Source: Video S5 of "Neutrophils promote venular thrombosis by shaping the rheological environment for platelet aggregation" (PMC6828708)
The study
The authors use in vivo microscopy of the cremaster muscle in anaesthetised mice to study clotting in small vessels of inflamed tissue, and test what platelets, leukocytes and blood flow contribute.

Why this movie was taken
To view platelets and neutrophils together in an inflamed vessel. The animal is a wild-type C57BL/6J male; in these experiments inflammation is induced by intrascrotal LPS, about 6 h before imaging. Clotting is provoked by photochemical injury: FITC-dextran is injected and the field is continuously illuminated at 488 nm. Platelets are white (DyLight 649 anti-GPIbβ antibody); neutrophils are orange (PE anti-Ly6G antibody). Single panel of multi-channel epifluorescence; labels mark the venule and one neutrophil (arrow). Postcapillary venules studied were 30-50 µm wide. The printed clock runs from 00:00:00 to 00:00:42, read here as h:min:s, though its format is not stated. No scale bar or flow direction is visible in the two frames checked.

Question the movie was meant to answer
Where and when do platelets and neutrophils appear in the venule after injury, and how are their positions related over time?

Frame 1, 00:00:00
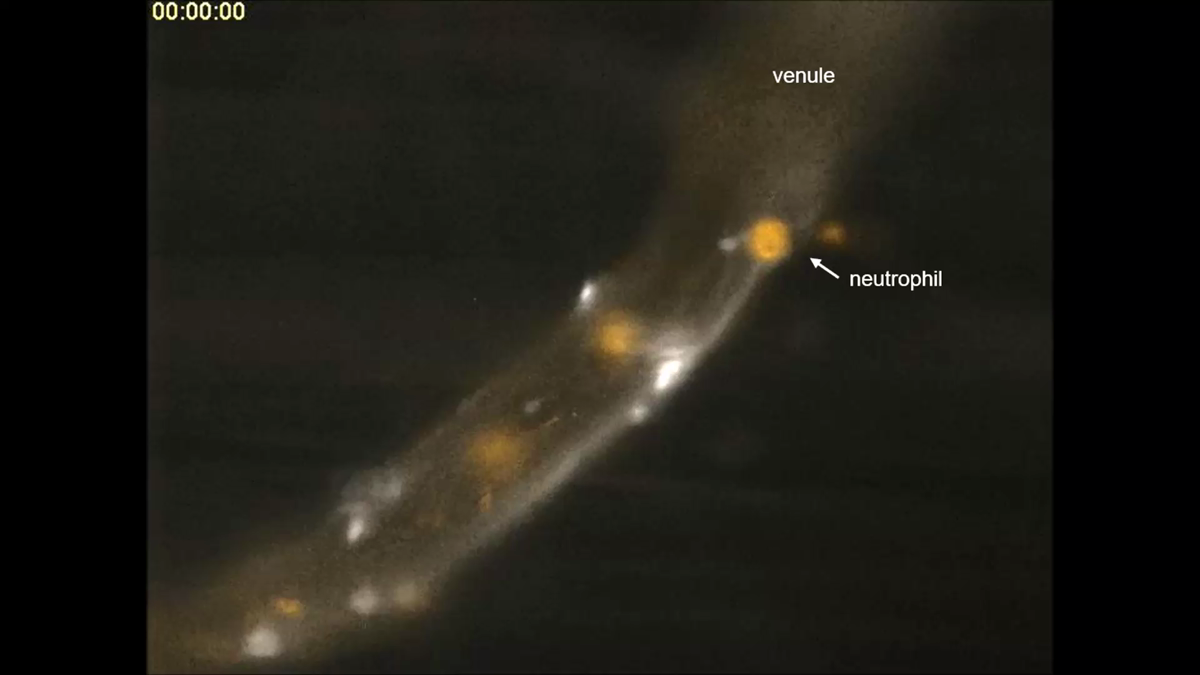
This is a postcapillary venule in mouse cremaster muscle, the segment where blood normally slips past a quiet, non-adhesive endothelium and where leukocytes are recruited in inflammation. In other work, LPS makes this endothelium display selectins and ICAM-1 and release von Willebrand factor. Neutrophils then roll and arrest, and platelets can tether through GPIb, the complex that the anti-GPIbβ antibody marks. Platelets can also bind neutrophils directly, through P-selectin–PSGL-1 or GPIb–Mac-1. Exciting FITC-dextran generates reactive oxygen species that injure the endothelium, so the experiment asks where platelets gather and whether neutrophils share those sites.

The venule already carries both cell types, but no platelet mass fills its lumen. Platelets form compact bright patches along both walls, probably adherent cells. The smooth, unbroken band along one wall is more likely platelets streaming close to the wall during the exposure than a continuous deposit. Several Ly6G-positive neutrophils lie within the vessel outline. The sharpest, round one sits at the wall where the band ends, with a small platelet signal beside it; another signal lies just outside the wall, possibly an emigrated neutrophil. At the far end of the segment from that cell, a small elongated Ly6G signal lies near a platelet patch. One frame cannot separate binding from overlap in depth, or arrest from rolling. The paper's companion recordings start with the injury, and an inflamed one shows only small platelet spots at 1 s. If this recording also starts there, its larger patches reflect LPS or earlier light exposure; otherwise they could be early photoinjury.

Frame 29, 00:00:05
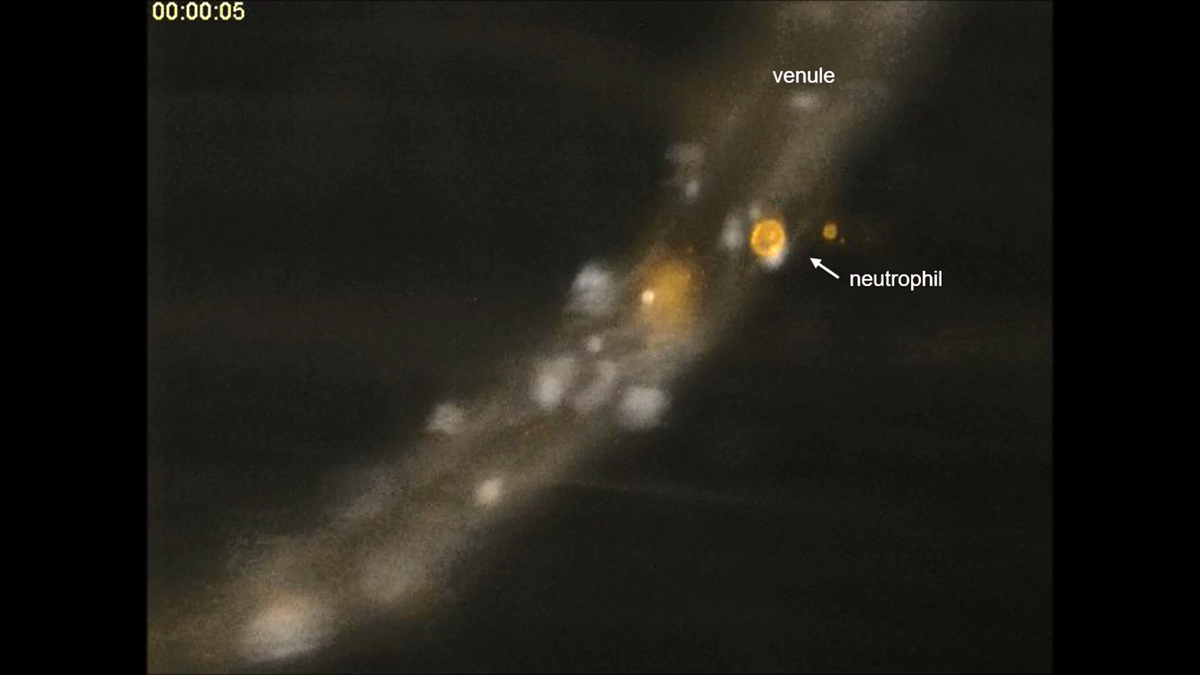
Neutrophils and platelets now share sites on the venule surface, but they hold on differently. The labelled neutrophil stays arrested while platelet signals appear around its edge; its sharp rim fits Ly6G on the cell membrane. Two other neutrophils travel along the vessel toward it at different speeds. The leading one creeps at about a third of a cell diameter per second, while the trailing one covers about one diameter per second, roughly 10 µm/s if a neutrophil is 10 µm wide, and closes on it until their signals can no longer be told apart. Both paces are far below free blood flow and suggest selectin-mediated rolling, and their shared direction probably follows the flow.

Platelets gather beside the trailing neutrophil, then a cluster remains after it moves on, so these platelets are probably held by the endothelium or each other, perhaps through von Willebrand factor. A compact platelet signal also overlaps the leading neutrophil.

A focus shift blurs and enlarges many platelet patches, including one at the wall far upstream, so their size does not measure growth. The long wall band is gone by 3 s, which fits platelets streaming along the wall rather than a stable deposit. No mass blocks the lumen.

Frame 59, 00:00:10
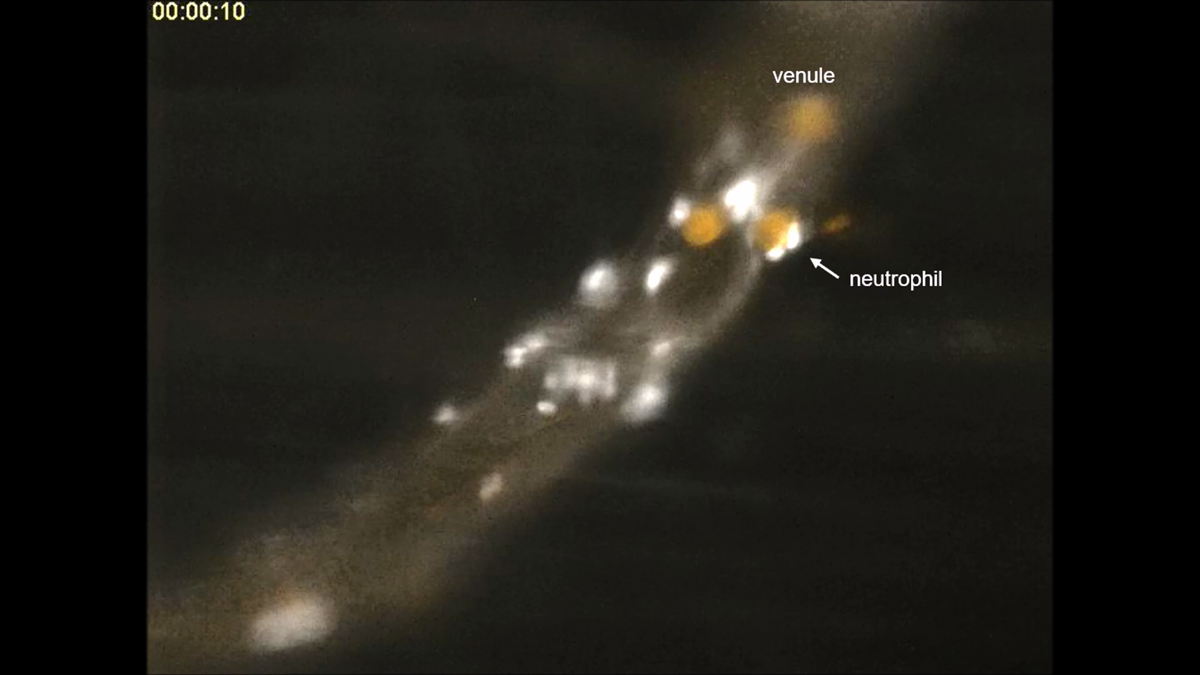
Platelets are now building up around the arrested neutrophil while other neutrophils travel on, so this stretch of wall is becoming a shared adhesive site. The two neutrophils that had merged in view separate again, so they overlapped without forming a lasting aggregate. One passes the arrested cell and creeps onward; the other lags, then slows almost beside it, probably because its bonds to endothelium or platelets last longer.

An elongated platelet cluster beside the lagging cell stays behind as it advances, supporting anchorage to the wall. New platelet signal appears at this cell's wall side, and the clusters flanking the arrested neutrophil brighten. Sharper focus contributes, but these clusters already look brighter when that neutrophil is similarly sharp, so some capture is likely real.

Curved platelet streaks converge between the two neutrophils, probably flow deflected around adherent cells. The lumen is narrowed here, but still passable.

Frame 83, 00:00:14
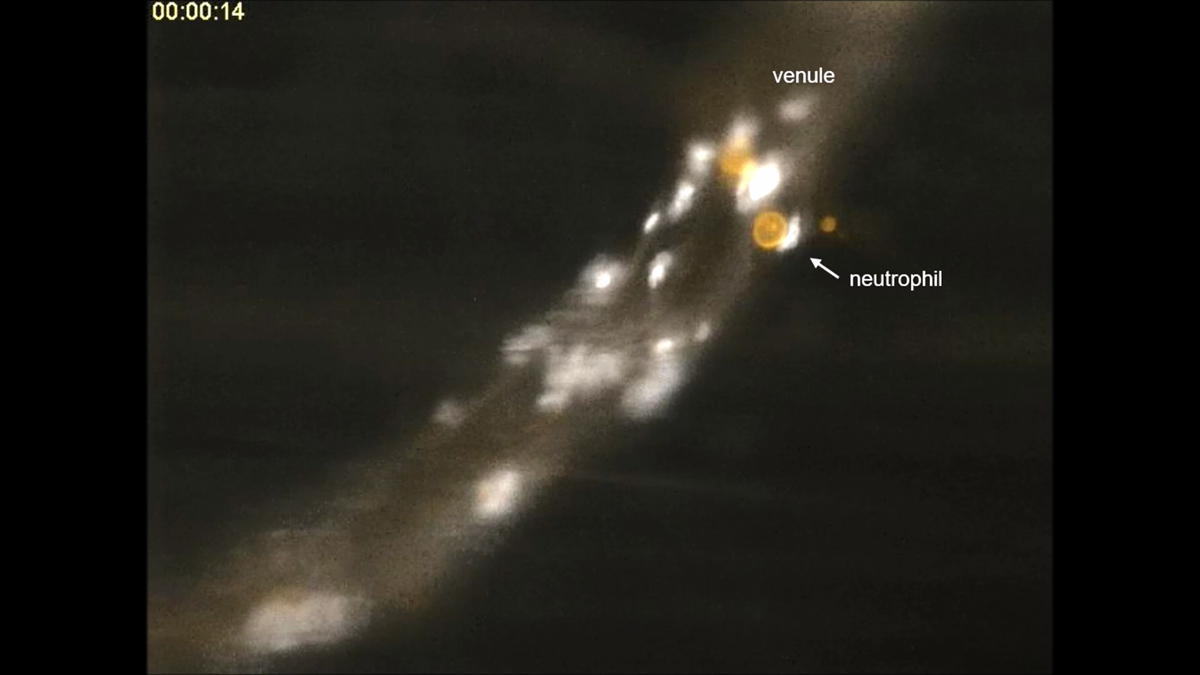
The venule is now capturing cells beside existing platelet deposits. The lagging neutrophil slips past the labelled, arrested cell, decelerates and then creeps at only about a fifth of a cell diameter per second for the last two seconds, bordered by platelets. In inflamed venules, such slowing often reflects a shift from selectin-mediated rolling to integrin adhesion, though platelet contacts may help hold this cell. The leading neutrophil instead speeds up to nearly two diameters per second and fades at the edge of view, so platelet-rich wall does not trap every neutrophil.

The bright cluster between the two retained neutrophils broadens and shifts along their direction of travel, suggesting that platelets are being added or the mass is deforming. New platelet patches line the opposite wall, including stretches without neutrophils, so platelets can also accumulate there without a visible neutrophil partner.

Far upstream, another platelet deposit grows on the wall over a faint Ly6G signal, and roughly doubles at 11 s as a bright clump joins or passes over it. From 12 s a clump travels away from that deposit at two to three neutrophil diameters per second, probably the same material, then slows at 14 s as it reaches an older wall spot. That looks like a small aggregate moving from one adhesive site to another, although its hold is unproven. The lumen remains open.

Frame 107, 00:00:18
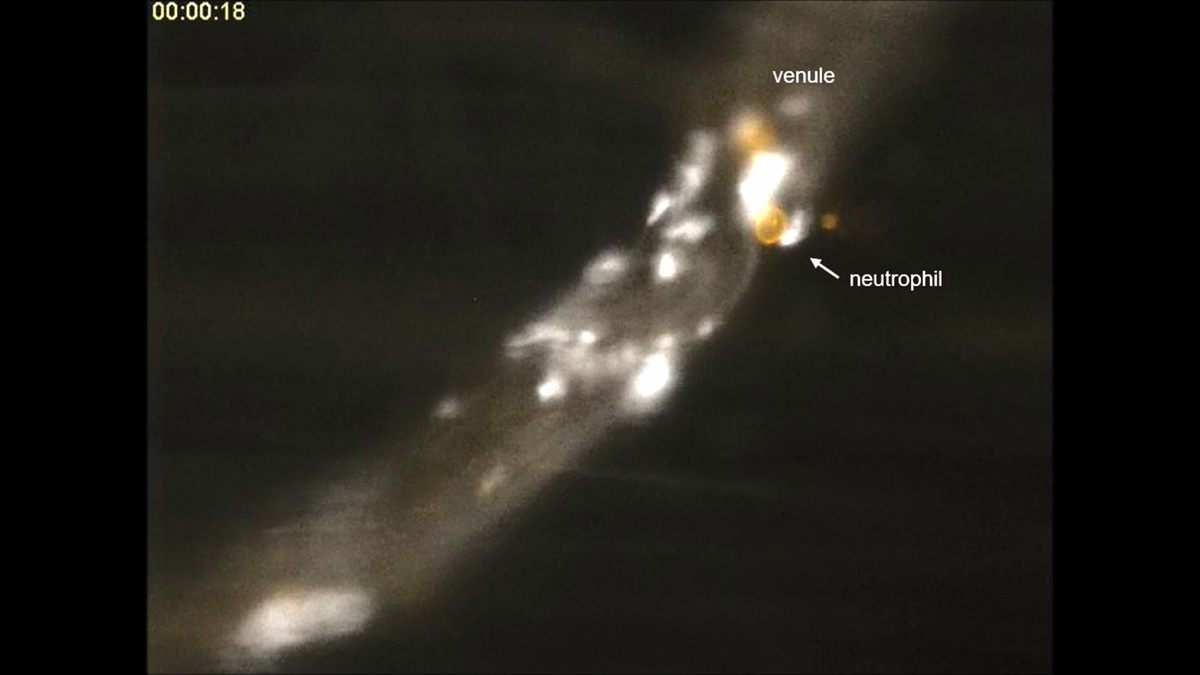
The platelet deposit between the two retained neutrophils is growing by taking in material carried along the wall. At about 15 s a small platelet clump appears just upstream of the labelled neutrophil and pauses there. By 17 s it is gone, and an elongated platelet signal lies along that cell's flank; by 18 s this has joined the main cluster. The clump probably slid downstream and was captured by activated platelets, perhaps through fibrinogen–αIIbβ3 bridges, although contact with the neutrophil may have helped. The labelled neutrophil holds its place, while its neighbour creeps on by less than about a cell diameter, so it is not yet firmly arrested.

The clump that had reached the wall spot farther back is gone by 15 s, leaving only the older spot, so its hold was weak. A broad platelet smear fills part of the lumen downstream in a single exposure at 15 s, probably a passing aggregate. From about 17 s, platelets brighten strongly against one wall upstream of the neutrophils, beside older deposits and without a visible Ly6G-positive cell, so a second growth site is starting. Platelets also persist in patches away from neutrophils, but the lumen still looks open.

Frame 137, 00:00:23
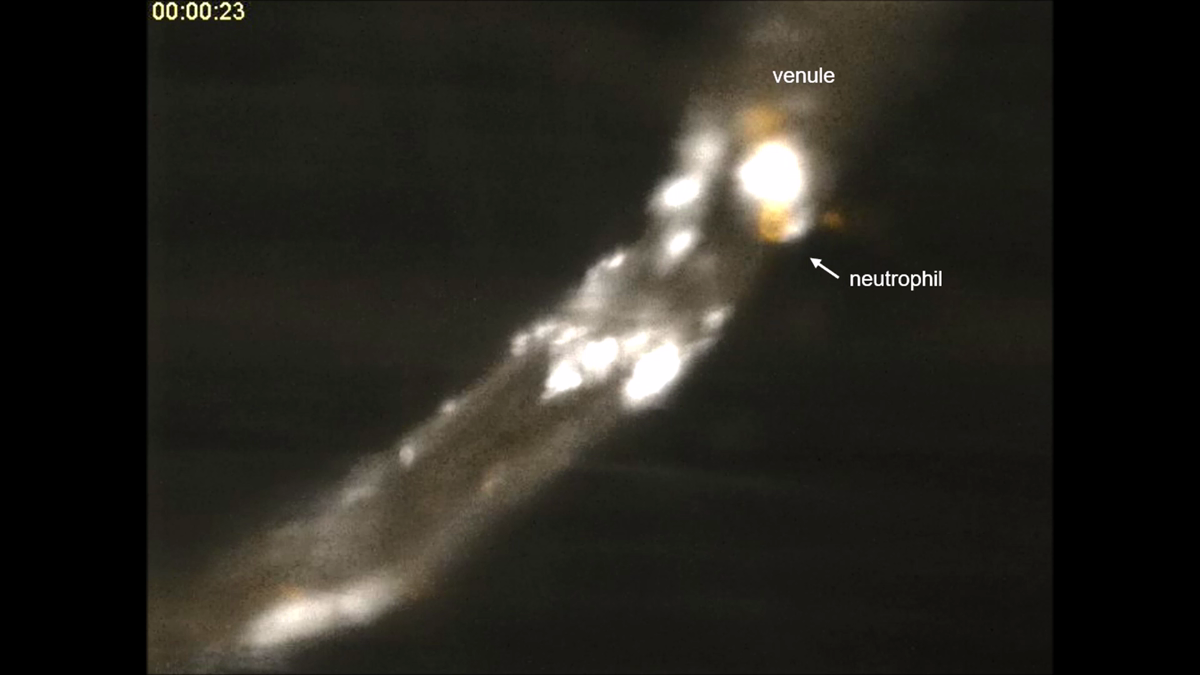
Platelets are now consolidating into larger aggregates, both beside neutrophils and away from them. Between the two retained neutrophils, the elongated deposit fills out into a broad, rounded mass that overlaps part of the labelled cell. Blur and saturation exaggerate its size, but it expands steadily, including while that neutrophil's rim is still visible, so platelet addition is likely. The mass lies just downstream of the labelled cell, where slowed flow could let even weakly activated platelets gather through von Willebrand factor, as described behind narrowings (PMC6763557). The channel left between it and the opposite-wall platelets shrinks to about 0.8 of a neutrophil diameter. The neighbour's creep slows further, which now favours its arrest too.

Upstream, separate platelet clusters keep brightening and enlarging, and by 23 s they form an almost continuous band across the venule's width. No neutrophil was evident there before the platelets became very bright, so platelet–platelet adhesion, probably reinforced by released ADP and thromboxane and by fibrinogen bridges, may suffice for growth here. In projection, platelets on the near or far wall could look like a bridge, so this does not prove occlusion.

The far-upstream wall deposit also thickens, with a Ly6G signal still at its luminal edge. Nearby, a platelet clump appears in the lumen at 20 s and one lodges on the wall at 22 s, perhaps the same one, so flow still delivers platelets.

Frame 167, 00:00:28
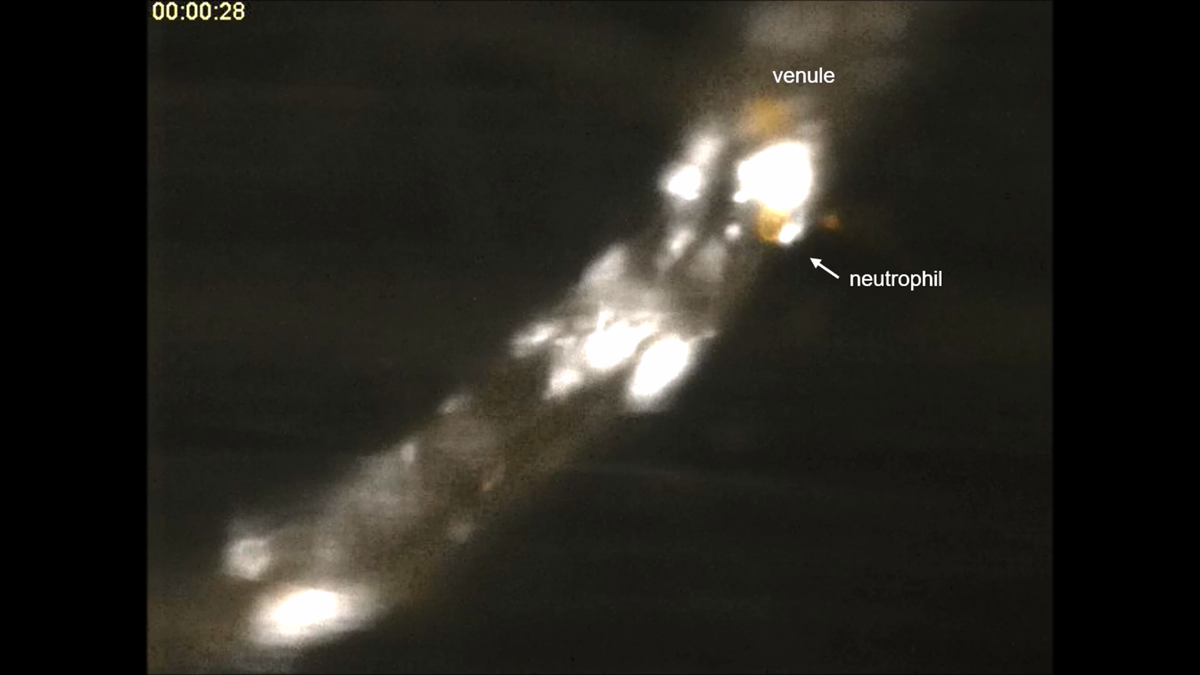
Platelets are consolidating the upstream band into a larger mass while the venule opens new capture sites around it. Within the band, central clusters that were separate at 23 s thicken and join by 27 s, and a gap to the opposite-wall cluster reappears at 28 s, so the two masses are probably apposed rather than firmly fused. Neutrophils are still not evident there, although platelet signal this bright could now hide one; the earlier band, before it saturated, also lacked them, which favours platelet–platelet adhesion as the main driver.

Plasma and platelets probably still pass: a curved streak runs along the wall toward the labelled neutrophil at 24 s, and fainter streaks recur at 26 s. That argues against complete occlusion, though resistance is likely rising.

Both neutrophils remain essentially arrested. The platelet mass between them broadens into the lumen, and a new small clump settles just upstream of the labelled cell by 26 s and stays, with a dimmer patch beside it on the luminal side.

The far-upstream wall deposit also saturates, covering its Ly6G signal's edge. Across from it, a ring-like platelet clump appears by 26 s and holds, perhaps platelets coating an unlabelled leukocyte, or simply a clump out of focus. Dim platelet patches also persist across the lumen from about 25 s, suggesting adhesion out of focus or slowing flow.

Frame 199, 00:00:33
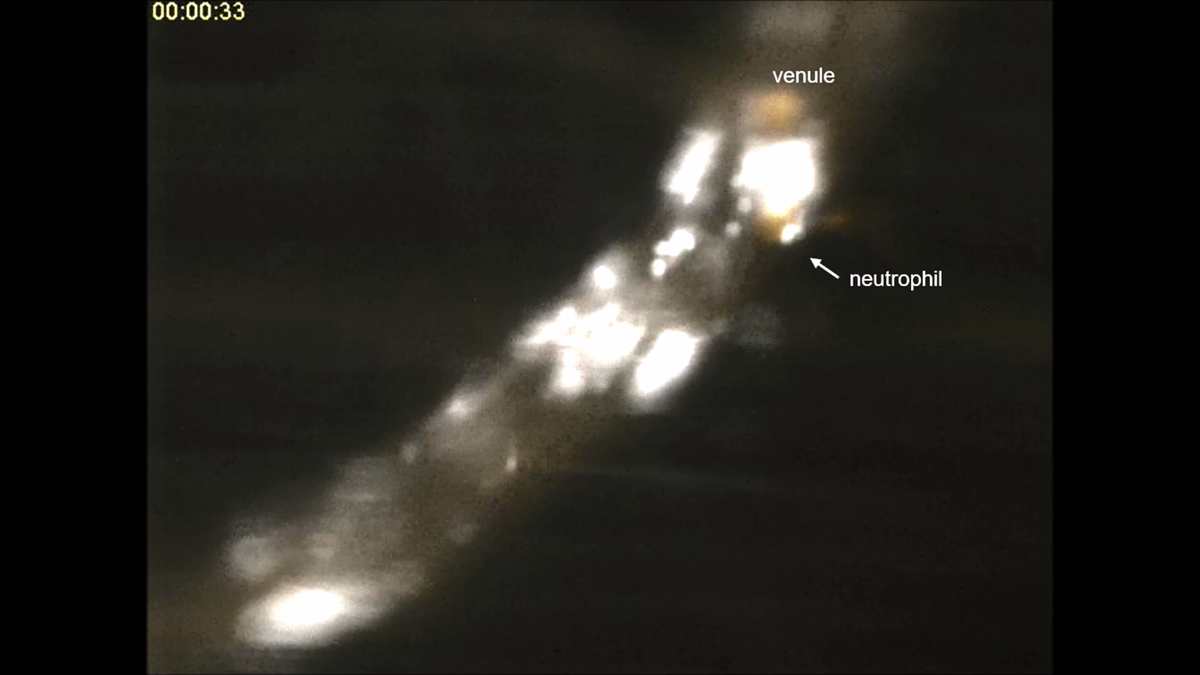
Platelets are now strengthening the deposits in the stretch between the upstream band and the labelled neutrophil, so growth is spreading downstream from clot to clot. Along the wall opposite that cell, small platelet clusters brighten from about 30 s and hold, the larger cluster beside its neighbour fills out, and a compact bright spot emerges at 33 s within an older, hazy wall deposit just downstream of the band. ADP and thromboxane carried from the band could be priming passing platelets here, though local photoinjury may suffice and refocusing may sharpen old deposits. By 32 s a second platelet bead joins the small clump beside the labelled cell, so a chain begins to reach back to the large mass. The band's central clusters keep merging, but the gap to the opposite-wall cluster persists.

Flow probably continues: a thin streak points along the lumen into the band at 32 s, and a wall clump brightens upstream by 33 s.

Both neutrophils stay arrested, and the saturated mass between them changes little. The far-upstream wall deposit also stops enlarging appreciably. Between it and the band, platelet signal returns from 29 s at a wall site where an older spot had lain beside a faint Ly6G-like signal, so this is probably renewed capture at an existing adhesive site. Neutrophils are still not evident in the band, but its brightness could hide one.

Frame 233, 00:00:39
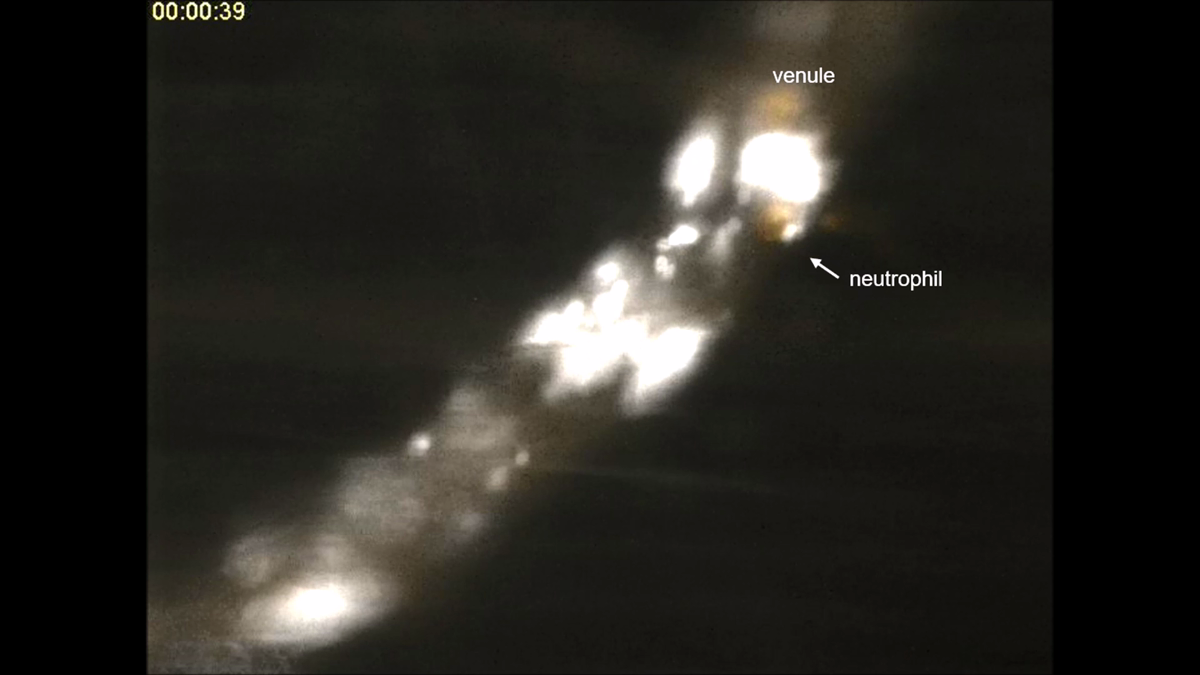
Platelets are now closing the remaining gap in the upstream band, so the clot probably obstructs more of the venule. The central mass and the opposite-wall cluster draw closer, join by about 36 s and stay joined. This suggests that the apposed masses I described earlier are now bridging, probably through fibrinogen–αIIbβ3 contacts, though overlap in depth still prevents calling it occlusion. By 38–39 s a platelet projection also extends from the band downstream, toward the wall cluster there.

Upstream of the band, dim platelet signal spreads through more of the lumen and brightens by about a quarter from 33 to 39 s. Platelets collecting there fit slowing flow behind the clot, though out-of-focus adhesion could look similar. Small deposits settle too: one appears beside an existing wall spot at 34 s and mostly holds, and another brightens beside an older spot on the opposite wall at 39 s. Faint streaks approach the band at 35 s, so some flow probably persists then; later flow is uncertain.

Both neutrophils remain arrested. The dim platelet patch on the luminal side of the labelled cell brightens at 34–35 s, and a chain of beads links it toward the large mass before both blur. Neutrophils are still not evident in the band, but saturated platelet signal could hide one, and mediators from neutrophils elsewhere could contribute.

